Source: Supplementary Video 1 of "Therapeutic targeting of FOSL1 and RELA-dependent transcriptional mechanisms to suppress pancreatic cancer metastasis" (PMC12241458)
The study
The authors use human pancreatic ductal adenocarcinoma cell lines to ask how an inflammatory signal (TNFα) and a growth factor signal (EGF), alone or together, affect gene expression and cell migration.

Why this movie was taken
It is the vehicle control for the single-cell migration tracking assay, to be compared with AsPC-1 cells given EGF, TNFα or both. One panel: AsPC-1 cells in culture, bright on a dark background. Cells carry outlines and trailing lines in many colours, apparently from the automated tracking software; the colours seem to tell cells apart rather than report a marker. The text does not say what makes the cells bright. Magnification ×10. The assay is described as one image every 15 min over 48 h, but the file has 97 frames, which would be 24 h at 15 min or 48 h at 30 min, so the frame interval is unsure. No clock or scale bar is visible in the first and last frames.

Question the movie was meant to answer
How do AsPC-1 cells behave and move over the recording when given vehicle only?

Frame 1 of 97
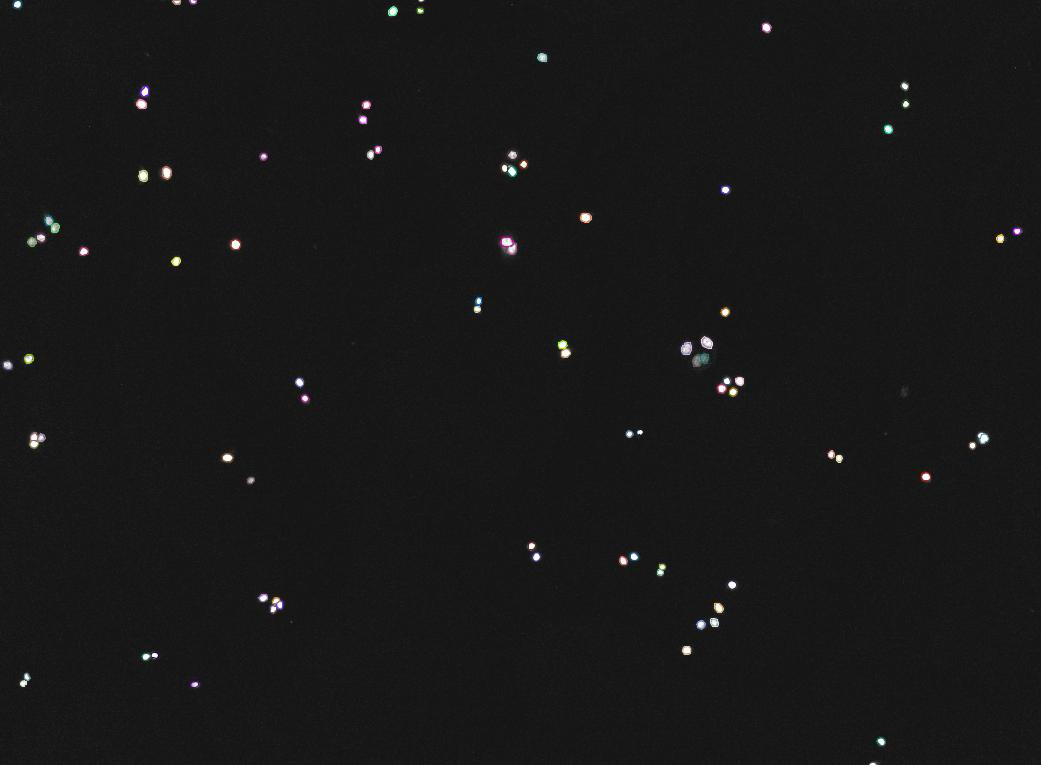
AsPC-1 cells, a line derived from the ascites of a patient with pancreatic ductal adenocarcinoma, are sparsely plated here, so each can crawl with free substrate around it. Such cells move by pushing out actin-driven protrusions, gripping the substrate through integrins and contracting the rear, while E-cadherin contacts tend to hold neighbours together. In AsPC-1, mutant KRAS already feeds growth signalling. In other epithelial cancer cells, EGF raises motility through EGFR, ERK and PI3K, and TNFα acts largely through NF-κB. With vehicle only, the movie measures the baseline: how far cells wander, divide or stay together without added ligand, although serum or their own secreted factors may still stimulate them.

At the start, the population is a mix of single cells, many close pairs and a few groups of three to five, separated by wide empty spaces. The pairs may be recent sisters or cells that settled together; one frame cannot tell. The signal is compact and rounded, probably nuclei, so protrusions and true cell contacts would not be seen. One group has larger, dimmer bodies, perhaps flatter nuclei, less label or a different focal height. No cell has a track yet, so motility is still unknown.

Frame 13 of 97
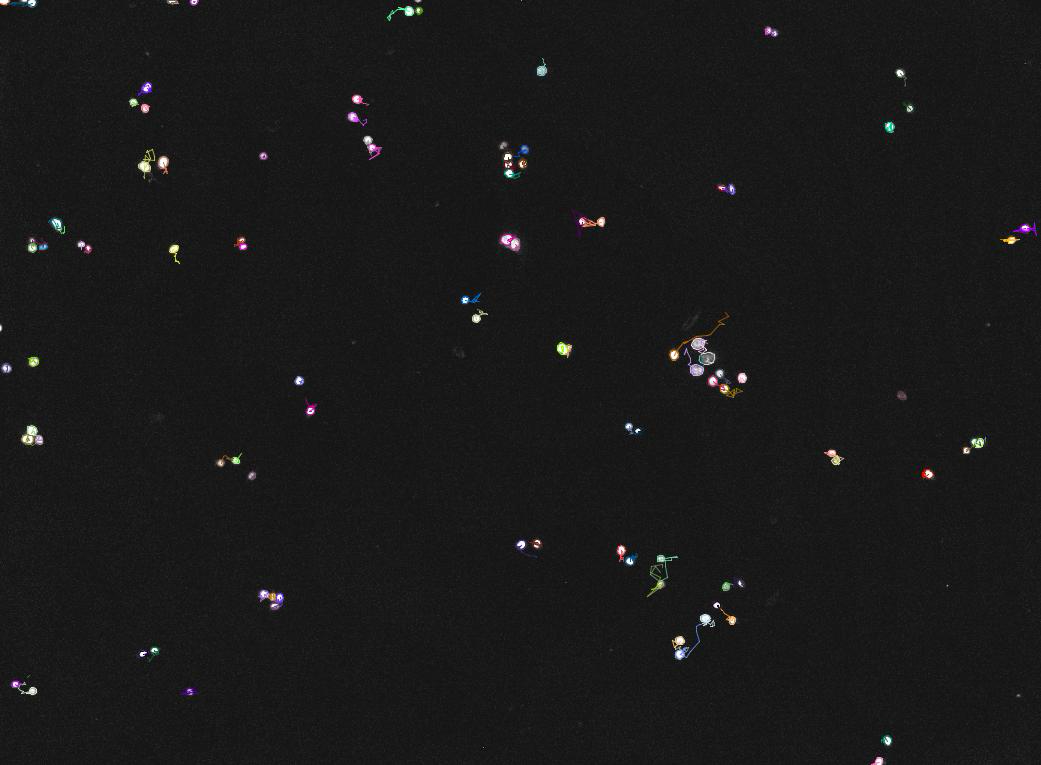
In vehicle, these AsPC-1 cells are motile, but mostly locally. Most tracks are short or fold back within a few cell widths, as expected if each cell's protrusions keep changing direction without a lasting external cue. A few cells go further: one single cell crawls to the edge of the large, dim group, and another leaves its neighbour, reaches a nearby cell early on and then stays beside it, so contact may be slowing it. One pair turns about itself while staying together, and another separates; the angular loops there may include swapped identities.

Several cells are proliferating too. At least five isolated single bodies become close doublets, most likely by division, although overlapping cells coming apart could look similar. This makes it likelier that some starting pairs were sisters, and fits mutant KRAS, probably with serum, driving the cycle without added EGF. The large, dim group only rearranges and stays together.

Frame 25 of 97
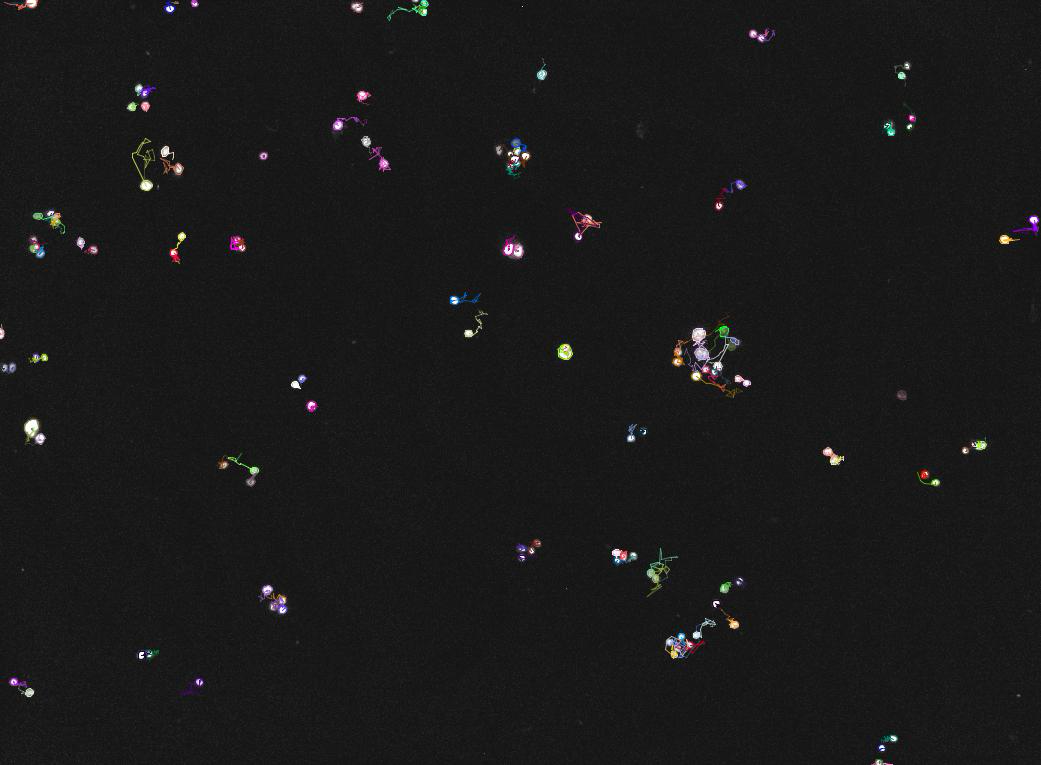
These AsPC-1 cells keep cycling without added ligand, and division is now spreading them out more visibly than crawling. At least five more isolated cells become close doublets, at different times across the interval, as expected of an unsynchronised population. Sisters differ in what they do next: one early pair moves a cell width or two apart, while most stay almost touching. Partial separation probably reflects re-spreading after mitosis, with each daughter building its own protrusions.

Migration remains local, but contacts change. One cell leaves its partner and crawls to a third cell nearby, two single cells close their gap before a third body appears beside them, and another pair moves apart. So adhesion looks reversible, consistent with weak or incomplete junctions, though junctions are not visible here. The large, dim group gains bodies and reshuffles without scattering; crowding makes its individual tracks less reliable. A few singles, including one faint body, neither move nor divide, so the population is heterogeneous: some may be quiescent or dying.

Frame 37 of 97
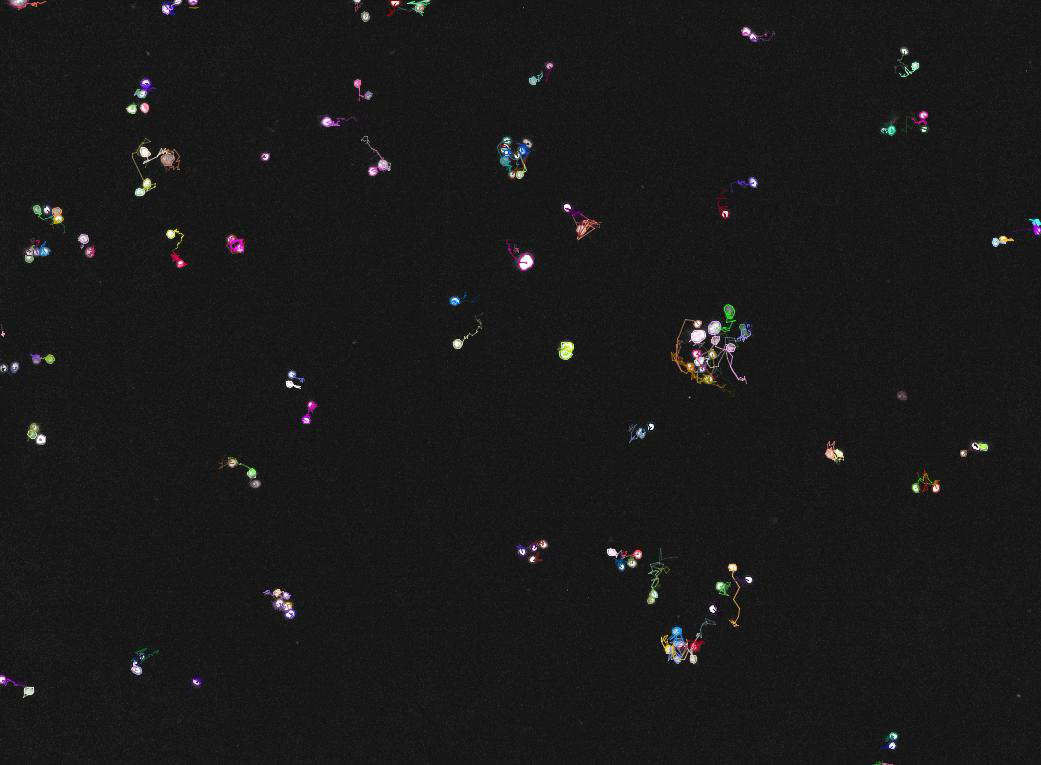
The AsPC-1 cells can sometimes switch from local wandering to a persistent run without added ligand. One single cell, slow at first, crawls about six nuclear widths in a nearly steady direction in the second half of the interval, passes a neighbouring cell and ends beside another. Holding one leading edge probably needs stable Rac-driven actin polarity; a local attractant from the neighbours is possible but untested. Most other cells still move only a cell width or two.

Division continues: at least five more single bodies become close doublets, at staggered times. Two bright pairs show how overlap can hide nuclei. One pair, already two bodies at the start, is stacked into one rounded body when the interval opens and comes apart into two lobes again by about frame 30, so this need not be a division; a third body seems hidden in the stack at first. In the other, two bodies that had stayed pressed side by side become one rounded, very bright body within a single frame, at frame 33, and shift aside. Two overlapping cells would explain that, as would a binucleate cell rounding for mitosis.

The large, dim group stays together but exchanges positions: a pair at its border moves inward while one large body edges outward. Several isolated singles, including the faint one, remain nearly still.

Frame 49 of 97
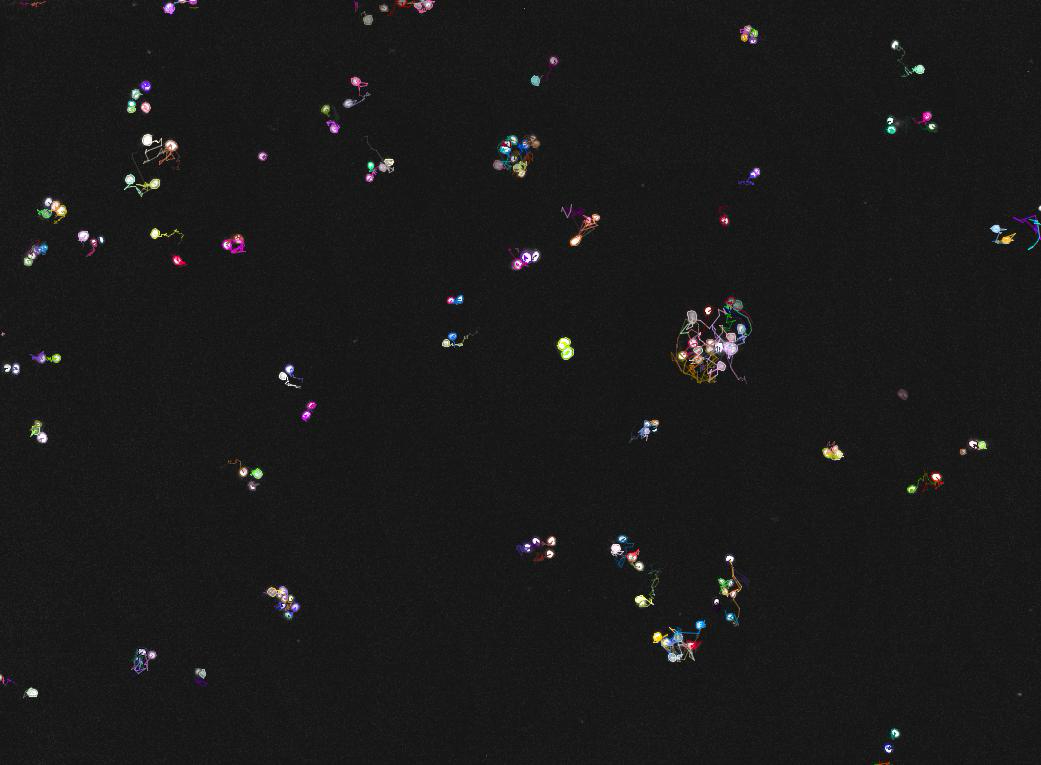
Proliferation is now building small clones. At least six more divisions seem to occur, still staggered across the population, but one close pair becomes a tight cluster of four within a few frames. Near-simultaneous division suggests these were sisters sharing a cycle length, supporting the earlier idea about starting pairs.

The rounded bright body formed from two side-by-side bodies stays compact for about six frames, shows three lobes at about frame 40 and has become three separate bodies by frame 45. That favours mitosis of a binucleate or polyploid cell, possibly with a multipolar spindle, although two overlapping cells, one of which divides, remain possible. The bright two-lobed body keeps its lobes together; as these were already two bodies at the start, they are better read as tightly attached cells than as one cell failing to split.

Persistent running proves transient: the cell that ran furthest turns back and settles beside a cell it had passed, so its front-rear polarity probably reset. In the large, dim group, two border cells slide around the rim in the same direction without leaving, so cohesion permits substantial movement. The faint single cell remains nearly still.

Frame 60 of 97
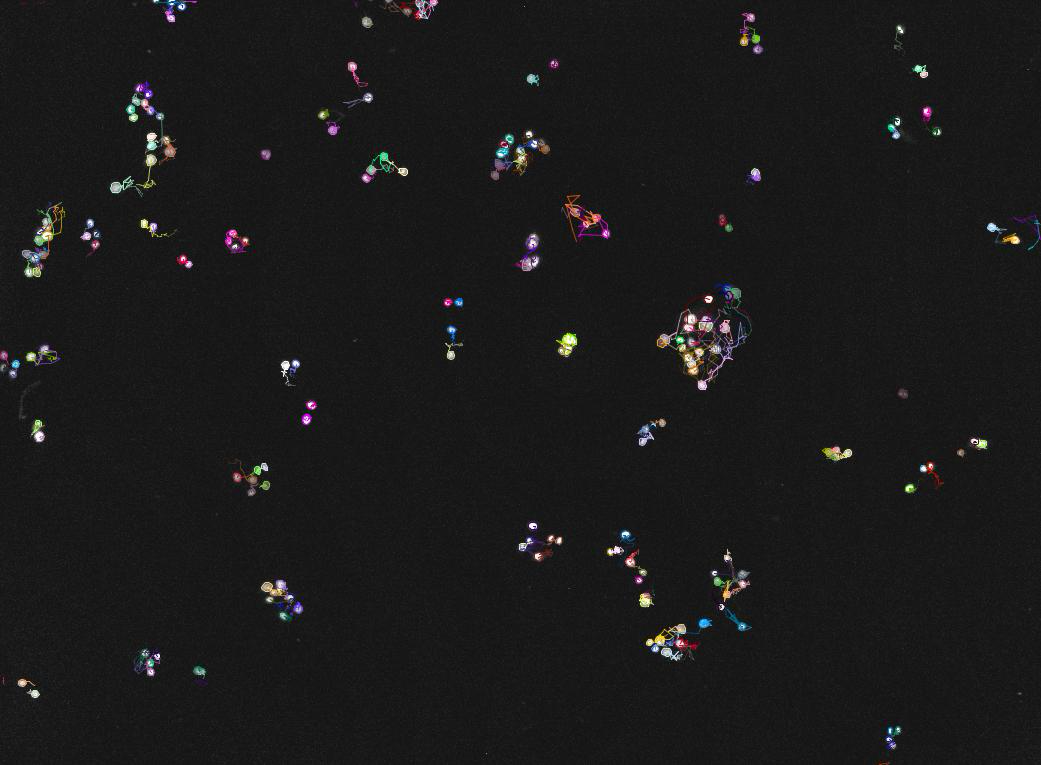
Division without added ligand is now enlarging the AsPC-1 clones, and the clones then loosen or join one another. At least four more single cells become close doublets at staggered times, and several small groups gain bodies; the number of resolved bodies rises by about a quarter. A tight foursome spreads until its members are clearly apart, probably as post-mitotic cells re-spread and crawl on weakly held contacts.

Elsewhere, two neighbouring clusters merge into one elongated group, and one partner of a separating pair moves to a nearby pair while the other moves away. Short-range wandering is enough to explain these encounters; attraction between cells is not shown.

The two bright clones now behave differently. In the two-lobed one, one lobe divides at about frame 52 while the other does not, and the bodies stay packed and pivot together. The three-body clone shows a fourth body at about the same time and opens into two pairs, one member growing larger and dimmer. So cohesion varies.

In the large, dim group, one rim cell moves outward and down one side while another slides along the opposite side in the opposite rotational sense. This argues against whole-group rotation and for individual neighbour exchange, though crowding may swap identities. The faint single cell still neither divides nor moves appreciably.

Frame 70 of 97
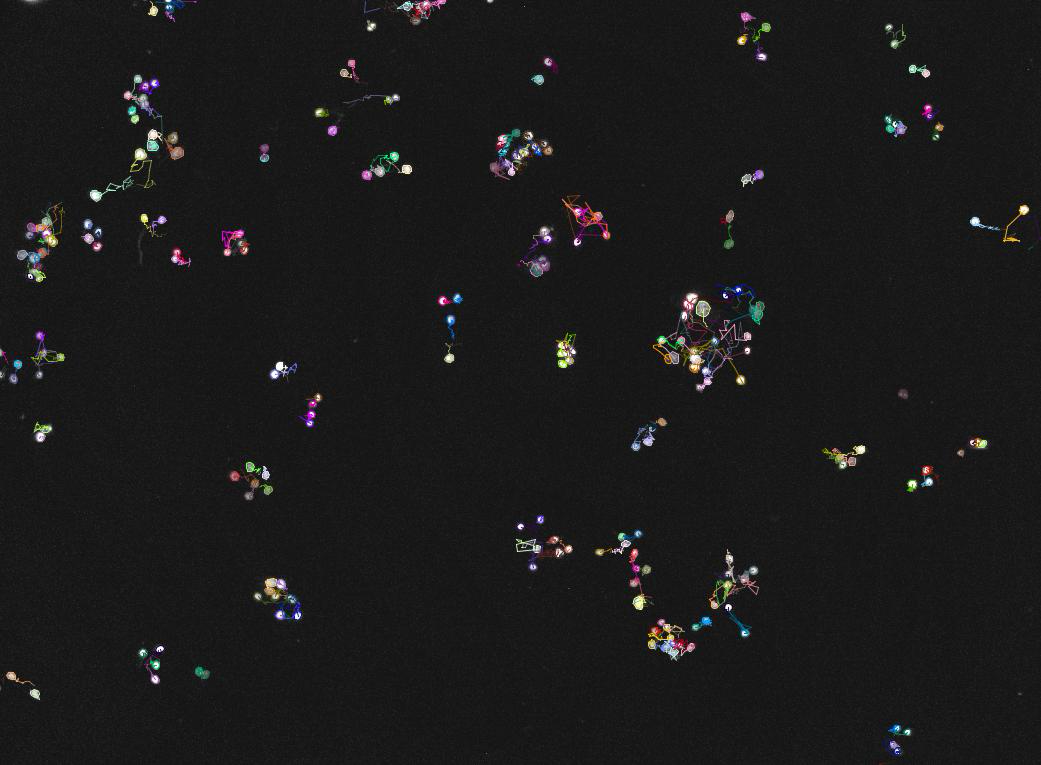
Long intervals without movement do not mean that these AsPC-1 cells have left the cycle. Several isolated bodies become close doublets at different times, including a dim single with almost no track, so some of the still cells noted earlier were probably in a long interphase. Only the faintest single remains both unmoving and undivided.

Crawling and division also follow one another in the same cell. One cell runs about two cell widths early in the interval, stops, then appears as a doublet, consistent with losing its leading edge and loosening its adhesions as it rounds for mitosis. A former close pair separates by several cell widths, while another cell leaves its partner and nears a neighbouring pair. Small clones loosen too, so contacts remain reversible without added EGF or TNFα.

In the large, dim group, a large rim cell slides along the border and a smaller one edges outward, yet neither breaks free. Its unusually large nuclei could be polyploid or simply flattened.

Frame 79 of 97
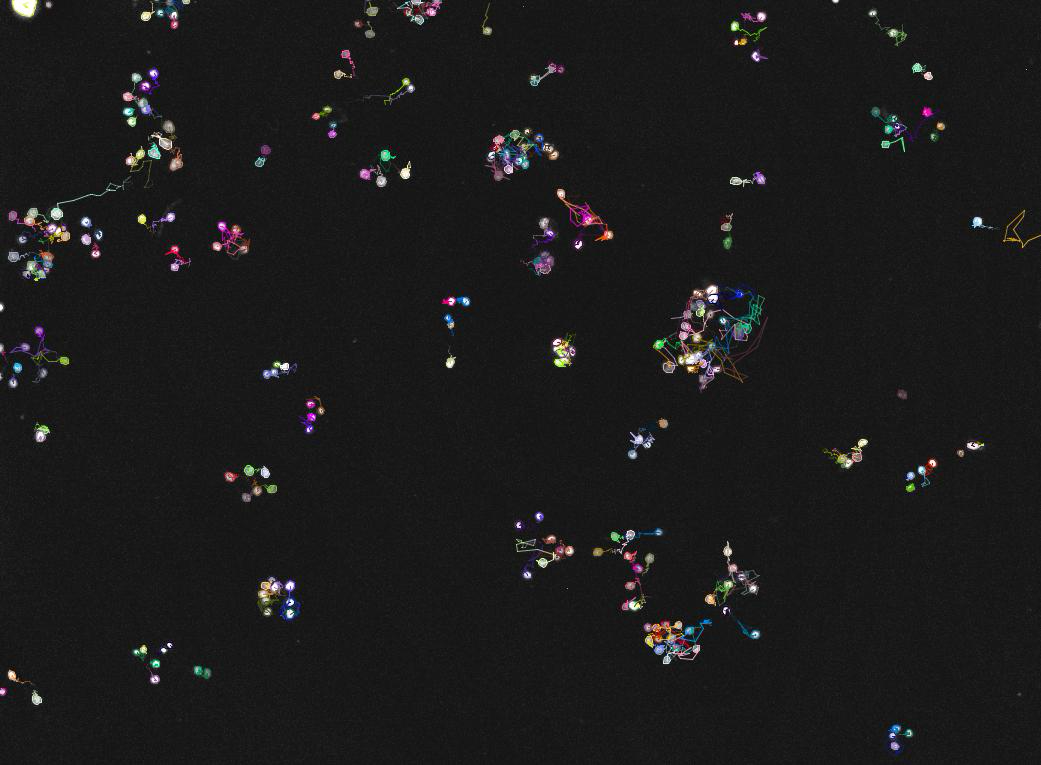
These AsPC-1 cells keep alternating between brief persistent runs and arrest, and arrest often comes on meeting other cells. One cell crawls about four cell widths in a steady direction, reaches a clone by the middle of the interval and then stays at its edge. The contact probably weakens its leading edge or holds it by adhesion. Chance encounter explains this as well as attraction does.

Elsewhere clones loosen: one compact cluster opens late, and one cell slides about two widths from its partner. A cell at the field border crawls out of view, so its track ends there. Division keeps its pace: about 25 to 30 more bodies can be resolved at the end than at the start, the same rate as in the previous interval, though many arise inside small groups where a split is easily overlooked and loosening also makes nuclei easier to count.

In the large, dim group, bodies disappear from one rim and concentrate on the opposite side, suggesting inward rearrangement rather than scattering, though the long straight track segments may be identity swaps. The large, very bright object at the border may be a floating aggregate or debris. The faintest single remains still.

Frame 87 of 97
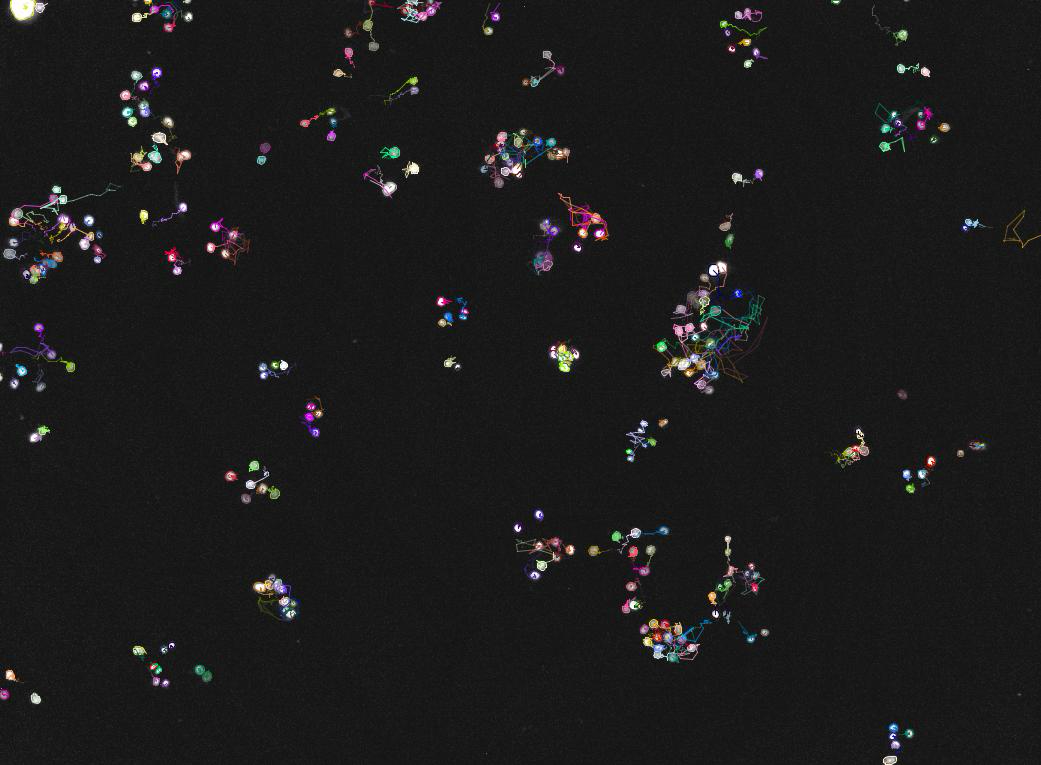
Division continues without added EGF or TNFα, still unsynchronised. At least four more single bodies become doublets at staggered times. One is a cell below a small chain that had stayed in place; at about frame 84 it gives a second body that is smaller than the first, so unequal division or fragmentation remains possible. Several small groups also gain bodies, including that chain, which curls into a compact ring.

Clones can tighten as well as loosen. In one group of four, the outer cells on opposite sides crawl one to two widths inward, turning a spread line into a close cluster. In a nearby trio, one cell closes the gap to its neighbour. Contractile pulling through cell contacts could draw them together, but so could chance crawling, and junctions are not visible.

In the large, dim group, a bright pair moves about three nuclear widths outward at the rim while staying close to it, so partial protrusion still does not become escape. The faintest single stays still.

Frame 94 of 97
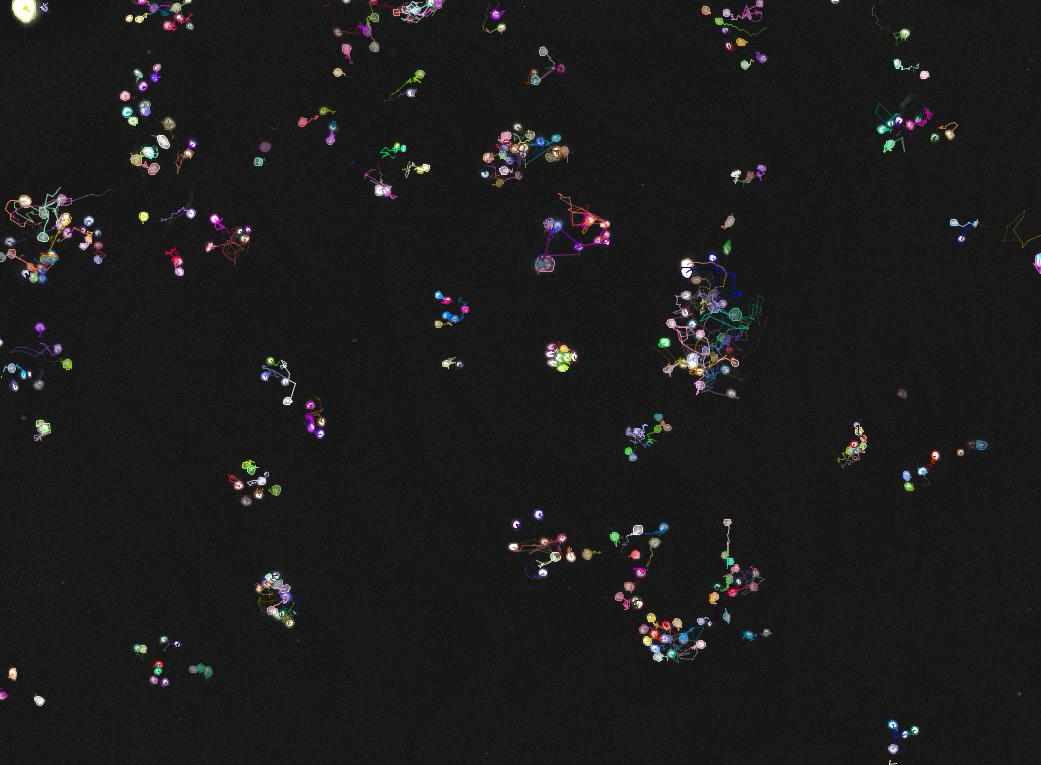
Without added ligand, AsPC-1 cells still divide, wander and trade neighbours near the end of the recording. One cell leaves a tight trio and crawls about two to three cell widths toward a neighbouring clone, without yet joining it. It probably set up a front-rear axis strong enough to break its contacts, while its former partners stay put. Several groups gain bodies at different times: a cell in the small ring becomes two early on, and a pair elsewhere becomes three, most likely by division. The tightest cluster also gains bodies without spreading, so cohesion still differs between clones.

In the large, dim group, the bright pair slides three to four nuclear widths around the upper rim, and a smaller cell follows the same rim for about five, so the gap between them narrows only slightly. Another cell edges out below. All remain nearby, so border movement still falls short of clear scattering. Long straight track segments between the large dim body and the trio beside it are probably linking errors, since the cells themselves barely move. The faintest single stays still.

